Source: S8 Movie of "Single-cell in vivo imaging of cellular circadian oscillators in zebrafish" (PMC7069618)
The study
The authors made a transgenic zebrafish line, Tg(nr1d1:VNP), in which the promoter of the core clock gene nr1d1 drives VNP, a short-lived, nucleus-targeted Venus fluorescent protein. They use it to follow clock-gene expression in single cells of living larvae during development and under different lighting.

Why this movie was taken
It shows one of six larvae (LD fish 4) raised in a 12 h light/12 h dark cycle and imaged by two-photon microscopy, from the dorsal side, at the pineal gland. Green is nr1d1:VNP signal. Seven image stacks of the same fish, 12 h apart, are set side by side, left to right: 3.5, 4.0, 4.5, 5.0, 5.5, 6.0 and 6.5 days postfertilization. Imaging was at lights-on (ZT0) and lights-off (ZT12); whole days appear to be ZT0 and half days ZT12. The 55 frames appear to step through depth, not time (not stated outright). Stacks were computationally aligned, which probably explains the slanted black borders. The larva was anaesthetised for each session and swam freely between sessions. No scale or depth step is given.

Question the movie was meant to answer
How does nr1d1 reporter signal in individual pineal cells compare across ages and between the two times of day, and do cells differ from one another?

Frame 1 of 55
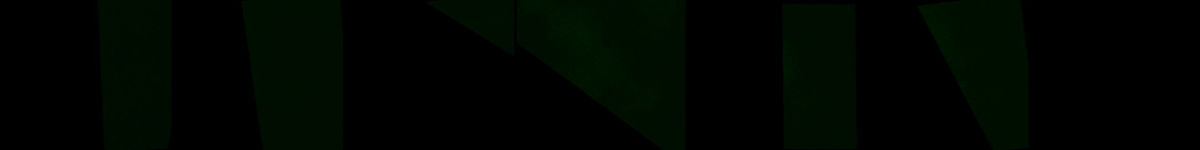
The zebrafish pineal gland lies just beneath the roof of the skull and contains photoreceptor cells that sense light directly, carry their own circadian clocks and drive nightly melatonin release. In vertebrate clocks generally, CLOCK and BMAL proteins activate repressor genes, whose products feed back to shut that activation down about once a day. One target, nr1d1, encodes a nuclear receptor that represses bmal genes. Here its promoter drives VNP, which collects in nuclei and is degraded quickly, so a nucleus's brightness should reflect recent promoter activity, lagging by the time needed to make, mature and clear the protein. Comparing lights-on with lights-off from 3.5 to 6.5 days probes both the daily rhythm and development, although two samples per day cannot give each cell's phase.

At this depth, probably one end of the stack, no pineal nucleus is resolved at any age. Only a faint, diffuse haze appears, clearest at 5.0 days and weaker at 6.0, perhaps out-of-focus signal or tissue autofluorescence. The 6.5-day panel is empty, and others are partly so, probably because alignment left no data there. This darkness therefore doesn't show that the clock gene is off, and the haze at 5.0 days isn't yet evidence of a dawn peak.

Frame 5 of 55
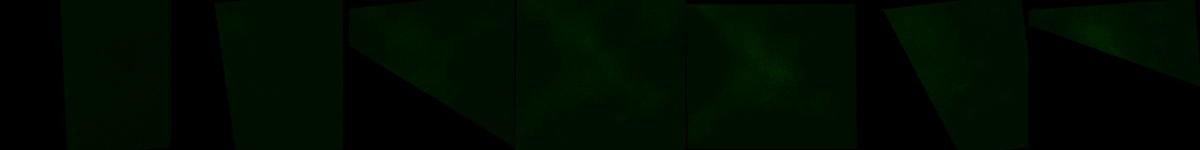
The optical section is probably still in brain tissue beneath the pineal gland, since no VNP-filled nuclei are resolved at any age. This study's whole-head stacks run from the brain upward to the skin, and these planes have the blurred look of deep tissue. VNP is targeted to nuclei, so reporter-positive pineal cells in focus should appear as compact bright spots. What appears instead is a smooth, oblique band at 5.0 and 5.5 days, a fainter glow at 4.5, and a brighter patch at 6.5. This could be blurred light from expressing cells just out of the focal plane, or weak fluorescence from the brain or its linings.

The 5.5- and 6.5-day panels gain signal as imaged tissue enters the aligned volume, supporting the earlier view that their darkness was missing data. Because the haze is at least as strong in these two lights-off samples as at 5.0 days, it gives no sign of a dawn peak. The 3.5- and 4.0-day panels stay nearly featureless, but unequal depth coverage could explain that without any developmental change.

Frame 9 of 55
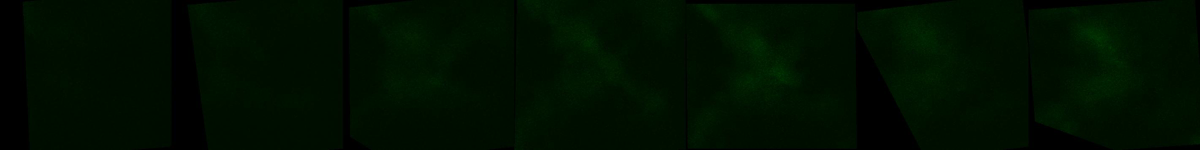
The section is rising through the same tissue at each age, probably nearer the underside of the pineal gland, but it has not reached resolvable VNP-filled nuclei. The haze strengthens gradually at 5.5 and 6.5 days, and crossing or branching bands now recur from 4.5 to 5.5 days. A pattern that returns in separate sessions suggests a fixed anatomical structure rather than a transient burst of nr1d1 promoter activity. Because two-photon excitation is largely confined to the focal plane, such broad bands are probably weak fluorescence from tissue between the brain lobes below the gland, plus some axial blur from bright cells nearby. The small brighter patch where the bands meet at 5.5 days could be the edge of expressing cells, but no nucleus is distinct.

The 3.5- and 4.0-day panels now contain mostly imaged tissue yet stay nearly uniform, so missing data alone no longer explains their dimness. A different depth, more scattering above, or lower expression could, so neither development nor time of day can yet be inferred.

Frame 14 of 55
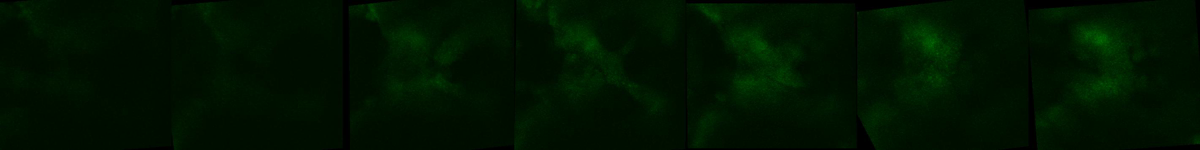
The section has probably reached tissue that lines the grooves between brain lobes just beneath the pineal gland. In other work the paired dorsal habenulae develop beside the pineal complex (PMC3827927), so some of these lobes may be habenulae. At 4.5 to 5.5 days the crossing bands sharpen into strips with defined edges and fine dark seams around darker, rounded territories, which may be neighbouring lobes with little signal. This sharpening weakens my earlier suggestion of axial blur: much of the signal now comes from material in focus. At 6.0 and 6.5 days the corresponding patch turns grainy, but its grains are not clearly nuclei. A few faint, rounded bodies beside the patch at 6.5 days could be the first weakly labelled nuclei; autofluorescent lining or pigment cells remain possible sources for the rest.

Faint versions of the bands now emerge at 3.5 and 4.0 days, so the younger larva probably has the same anatomy, dimmer or at a different level. From 4.5 days on, brightness does not alternate between lights-on and lights-off. Without clearly resolved nuclei, that says nothing yet about clock rhythm.

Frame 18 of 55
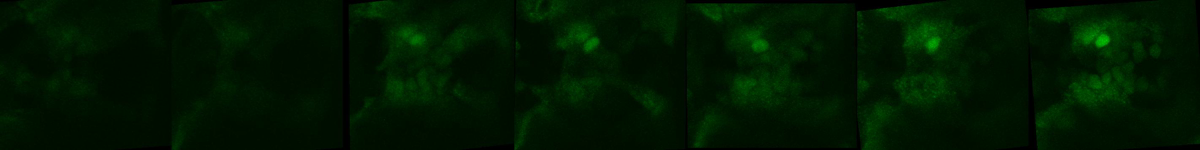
The optical section has now reached cells with resolvable reporter signal, probably the underside of the pineal gland. From 4.5 to 6.5 days, one compact oval nucleus sharpens in nearly the same place, beside a dimmer glow, so it is probably the same cell seen again in each session. VNP is short-lived, so its presence at both lights-on and lights-off means the cell keeps renewing it and its nr1d1 promoter is never silent for long. Its level is similar at 4.5, 5.0 and 5.5 days and roughly half as high again or more at 6.0 and 6.5, so in this plane the cell shows a rise with age and no clear day-night alternation. The section may, however, cut it at different levels.

Nearby, a cluster of much fainter nucleus-sized bodies appears, clearest at 4.5 and 6.5 days. These are probably weakly expressing cells, an early sign of cell-to-cell difference. At 3.5 days there are only blurred bodies, and at 4.0 no nucleus is resolved.

The brighter patch at 6.0 and 6.5 days, which I had left unexplained, was probably partly blur from this nucleus.

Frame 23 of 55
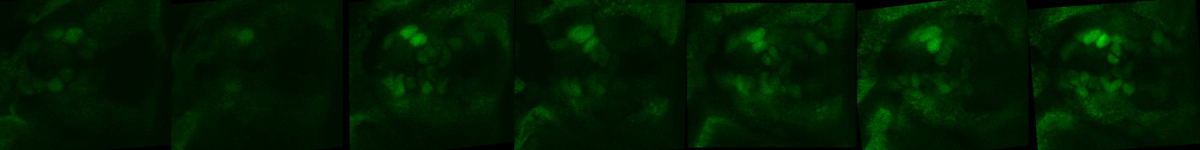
The section has entered the pineal gland proper: nuclei now lie in two groups flanking a darker centre, possibly the gland's lumen. The glow beside the first bright nucleus sharpens into a second nucleus, making a strongly expressing pair from 4.5 to 6.5 days, while neighbouring nuclei stay several-fold dimmer in the same plane. Depth alone is therefore unlikely to explain the contrast. The cells probably differ in nr1d1 promoter strength, perhaps by cell type or maturity.

At 3.5 days a few weak nuclei emerge in both groups, so some cells already express the reporter. At 4.0 days only one or two blurred spots appear. The weaker cells look fainter at 5.0 than at 4.5 or 5.5, by about a quarter to a third, and a smaller majority look fainter at 6.0 than at 5.5 or 6.5. This alternation, over a general rise with age, suggests more VNP at lights-off. The bright pair dips at 5.0 too, but not at 6.0, so the later dip is not shared by every cell. Imperfect depth matching still matters.

The fine-grained patch at 6.0 days remains non-nuclear, so is probably autofluorescence.

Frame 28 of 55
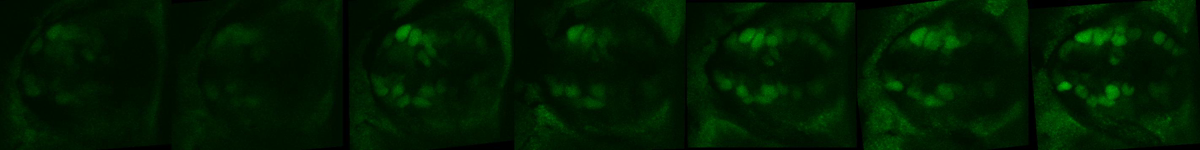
The pineal gland's architecture is now clear: reporter-positive cells line both sides of a dark centre, probably the lumen, inside an oval border separated from grainier surrounding tissue. Because VNP is confined to nuclei, dark seams of cytoplasm and membrane separate even tightly packed neighbours. At 6.0 days, the section leaves one rounded nucleus and resolves two large ones behind it, while another across the lumen brightens as it comes into focus.

Cells that looked weak in the previous plane, especially across the lumen at 6.5 days, now rival the original pair, so I underestimated depth's contribution to that contrast. Some nuclei nearer the lumen stay dim beside bright ones, so real cell-to-cell differences remain likely.

With similar gland outlines in view, nuclei are about a quarter dimmer at 5.0 than at 4.5 and recover strongly by 5.5; they are slightly dimmer at 4.0 than at 3.5. At 6.0 days they are on the whole no dimmer than at 5.5, while 6.5 is brightest and shows more labelled nuclei. The 5.0-day dip supports higher VNP at lights-off over a developmental rise, if imaging conditions matched, but this plane gives no 6.0-day dip.

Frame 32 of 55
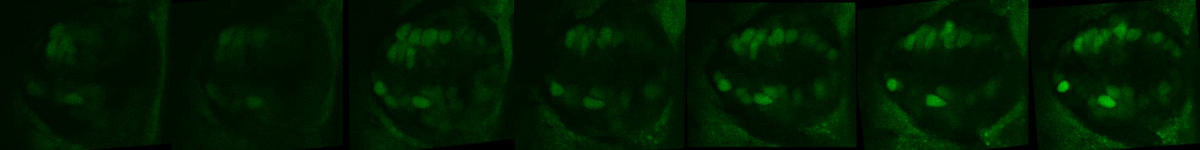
The section rises further through the gland, where the cells on one flank stand in a close row of elongated nuclei, many with their long axes pointing toward the presumed lumen. This suggests an epithelium-like palisade, as expected if many are photoreceptor cells facing the lumen, though VNP alone doesn't identify them. Across the lumen, several nuclei leave the plane while two remain prominent: a rounded one near the gland's narrow end and an oval one farther along. Both recur from 4.5 to 6.5 days, with fainter counterparts at 3.5 and 4.0, so they are probably the same two persistently expressing cells.

These two are nearly as bright at 5.0 as at 4.5 days, climb at 5.5, and are still brighter at 6.0, so the lights-off excess is not uniform: cells may differ in rhythm, or rising expression may mask it. Most other nuclei drop by about a fifth from 4.5 to 5.0 days while surrounding tissue does not dim, which remains the stronger evidence. At 4.0 days nuclei look blurred and are not clearly dimmer than at 3.5, so that comparison adds little here.

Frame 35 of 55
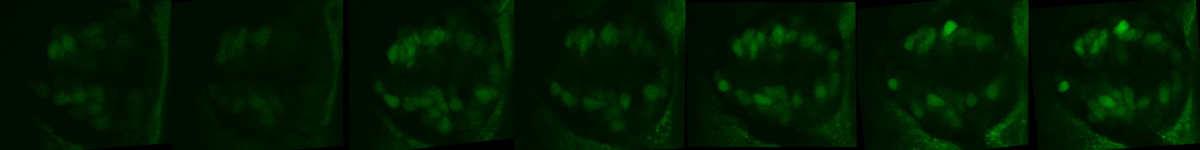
The section moves toward the top of the gland, where the flank that had seemed sparse fills with nuclei, so reporter-positive cells now line both sides of the dark centre and, at 5.5 days, curve around its broad end. This strengthens the lumen reading. The two persistent nuclei on that flank fade gradually as the plane leaves them, which is a depth effect and not falling VNP.

In the opposite row, one nucleus on the outer side brightens at 6.0 and 6.5 days well above its neighbours, with no equally bright counterpart at 4.5 or 5.0. That cell's promoter may have become more active with age, or the younger sections may miss it.

Many nuclei look dimmer at 5.0 than at 4.5 or 5.5, and modestly dimmer, by roughly 15%, at 6.0 than at 5.5, supporting higher VNP at lights-off. Because the outer nucleus is far brighter at 6.0 than at 5.5, uniformly weaker imaging is an unlikely explanation for the 6.0-day dip; cells probably differ in rhythm or baseline expression.

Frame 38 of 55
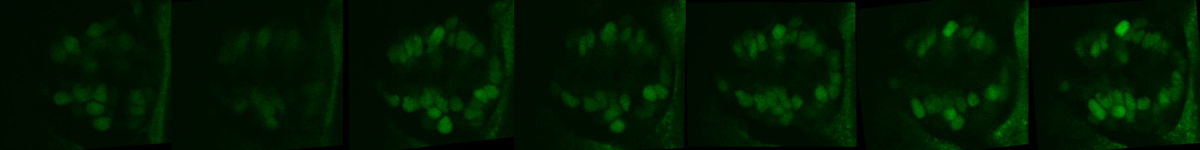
The gland's cells prove to be stacked more than one deep: behind the nuclei nearest the lumen on the filling flank, further nuclei sit toward the outer border, so this is not a simple single-layered palisade. These could be photoreceptor cells at staggered heights or another pineal cell type, which VNP alone can't tell. Around the broad end, more nuclei sharpen, most completely at 4.5, 5.5 and 6.5 days, while the rounded nucleus at the narrow end continues to leave the plane.

The outer nucleus that stood out at 6.0 and 6.5 days now has probable counterparts at the same place from 4.5 to 5.5, bright but weaker, so depth explained part of that contrast. Its signal dips at 5.0 but climbs through 6.0 to 6.5, so in this cell a rise with age outweighs any 6.0-day dip.

On the filling flank, crisp nuclei at 3.5 days contrast with dim, blurred ones at 4.0, and the typical nucleus is about 30% dimmer at 5.0 than at 4.5. Both fit higher VNP at lights-off, but the 4.0-day blur keeps that comparison weak. A recurring outermost nucleus is only slightly dimmer at 5.0.

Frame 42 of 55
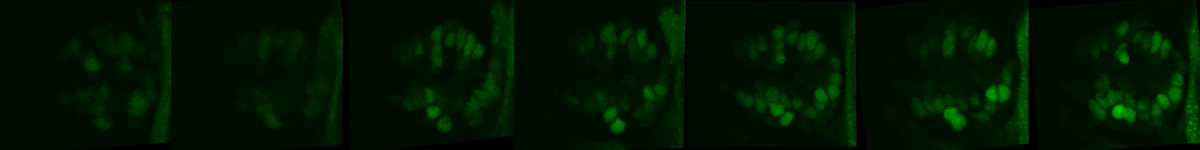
The higher section makes cell-to-cell differences in nr1d1 reporter level harder to attribute to a shared rhythm. On the formerly sparse flank, an adjoining outer pair of nuclei sharpens into some of the gland's brightest, and its probable counterparts look at least as bright at 5.0 and 6.0 as at 5.5 days. This runs against the general lights-off excess, so these cells may have a different phase, a weaker rhythm or a high baseline. At 5.0 days the outermost of them is now at least as bright as at 4.5, so its slight earlier shortfall was a depth effect. In the opposite row, many nuclei still look dimmer at 5.0 than at 4.5 or 5.5.

Inward of that row, a lumen-side nucleus brightens at 6.5 days as the outer one leaves focus. It has probable counterparts at 3.5, 4.5 and 5.5 days, so cells are layered here too. At the broad end, one 6.5-day nucleus shows dark internal clefts, perhaps nucleoli excluding VNP, or overlapping nuclei. The 4.0-day nuclei remain faint and blurred.

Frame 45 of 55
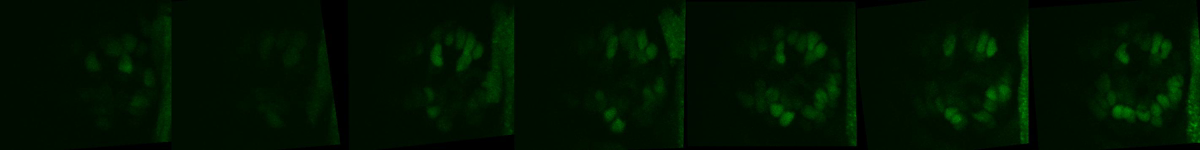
The section is passing out through the top of one flank while still cutting the opposite row. From 4.5 to 6.5 days the bright outer pair dims plane by plane, and the layer inward of it nearly vanishes at 6.5 days as neighbours sharpen, one a crescent beside a dimmer nucleus. Tissue behind the gland's broad end holds its signal, whereas the space beyond its narrow end is almost black, as expected where the plane has already left the head. The fading is therefore mostly cells leaving focus, not VNP loss.

The pair, brighter at 6.0 than at 5.5 days three planes earlier, is now about equal in the two. Its exception to the lights-off pattern therefore depends on matching depth; peak brightness through the stack, still higher at 6.0, is the fairer comparison.

In the opposite row, lumen-side nuclei stay strong at 4.5 days and one sharpens at 3.5, but their probable counterparts are about a third weaker at 5.0 and barely visible at 4.0. This fits higher VNP at lights-off, but the plane's typical nucleus shows no 5.0-day dip, because the 4.5-day flank has already left focus.

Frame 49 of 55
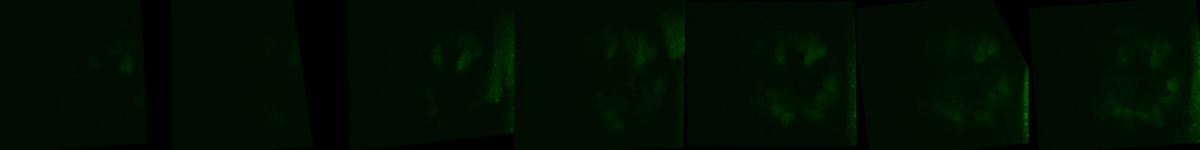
The section is nearing the dorsal surface of the pineal gland, just under the skin, and the fading nuclei reflect that depth rather than the clock switching nr1d1 off. Only background now remains beyond the gland's narrow end, as expected where the plane has left the head. At 6.5 days, neighbours at the broad end fade quickly while one rounded nucleus stays distinct, probably because its cell lies nearer the surface. In the opposite row, a lumen-side nucleus becomes clearer before dimming too, supporting layered cells. Many nuclei, however, fade together with their outlines intact, and the tissue behind the gland now dims as well. Blurred light from cells just below the plane, or the end of the recorded data, probably contributes.

The bright lumen-side nucleus in that row remains strong at 4.5 days and outlasts its neighbours at 3.5. Its probable 5.0-day counterpart becomes more distinct in these planes, so depth explained part of its earlier weakness, yet it stays dimmer than at 4.5. That still fits more VNP at lights-off. At 4.0 days almost nothing remains, so this depth adds little there.

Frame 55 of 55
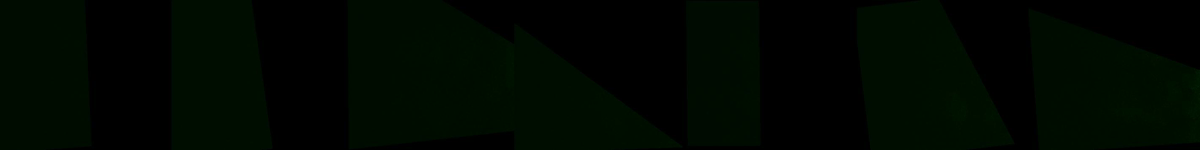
The pineal cells have not shut nr1d1 off: the nuclei fade in place over these planes, and tissue behind the gland fades with them, both losing roughly a third of their signal per plane. At 5.0 days, the elongated lumen-side nucleus keeps its outline while dimming steadily, until the edge of the aligned data cuts it off. The ring around the lumen at 5.5 days likewise lingers as a ghost before vanishing, and no new nuclei replace it. A plane rising out of the gland's dorsal surface would leave such ghosts, because bright nuclei just below still contribute blurred light. The sloping tissue behind the gland should shift sideways rather than fade in place, however, so the end of the recorded stack, perhaps smoothed by alignment, probably adds to the fading.

These planes add nothing about rhythm. The earlier ones support persistent, uneven expression among cells, rising overall with age, and more VNP at lights-off in many. Depth mismatch and two samples per day leave each cell's phase unresolved, and this is one fish.

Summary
The pineal gland is built from light-sensing and other cells and carries its own clock (PMC4009245, PMC6372210). In vertebrate clocks generally, CLOCK and BMAL activate repressor genes that feed back on them. VNP is short-lived, so its nuclear level reports recent nr1d1 promoter activity. The frames step through depth, so time is read across the seven sessions. They probably run upward, from brain to skin, as the study's whole-head stacks do.

The first planes (frames 1–14) show mostly blurred brain tissue beneath the gland. From frames 18–23, the section enters the gland's underside, and by frames 32–42 layered nuclei surround a dark centre, probably the lumen. At 3.5 days some cells already express the reporter; at 4.0 days nuclei look blurred and no brighter. At 4.5 days many nuclei are bright, most then dip at 5.0 and recover at 5.5. The 6.0-day dip is smaller and uneven, and 6.5 days is generally brightest. Promoter activity therefore seems to rise with age over an alternation favouring lights-off. The final fading (frames 49–55) reflects the plane leaving the gland's top and the end of the stack, not clock shutdown.

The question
The movie answers partly. Many pineal nuclei hold more VNP at lights-off than at neighbouring lights-on sessions, over a general rise with age. Typical nuclei fall by about 15–30% from 4.5 to 5.0 days, then rise by about 35–60% at 5.5, best seen in frames 28–42. From 5.5 to 6.0 the typical change is near zero. The 4.0-day dip is weaker evidence because that session is blurred. Another light-dark larva of the study shows the same alternation, and one kept in constant darkness shows little, which favours a light-dependent rhythm over session-to-session imaging differences.

Cells clearly differ in brightness within one session (frames 23–42). Some also change differently: the two prominent nuclei in frame 32 and the outer pair in frame 42 barely dip at 5.0 relative to 4.5 and keep rising at 6.0. Depth mismatch, two samples per day and few fish leave phase, amplitude and differences between individuals unresolved.

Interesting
1. Bright nuclei recur at matching positions from 4.5 to 6.5 days (frames 32 and 42), suggesting that expression level is a stable cell property, perhaps set by cell type. I am fairly confident of the recurrence, but not of its cause. Photoreceptor and projection-neuron markers, with cells tracked individually, would test this.

2. The outer pair in frame 42 lacks a clear lights-on dip. These cells may have a shifted phase, a weak rhythm or a high baseline. Confidence is low, because their 6.0-day lead over 5.5 disappears by frame 45. Whole-nucleus measurements every two hours, normalised to a constitutive nuclear reporter, would separate these options.

3. Nuclei lie more than one deep around the presumed lumen, with dim and bright ones adjacent (frames 38–42). Distance from the lumen might relate to cell type or maturity. I am moderately sure of the layering, but the link to expression is a guess. Membrane and lumen markers, cell birth-dating and three-dimensional brightness maps could test it.

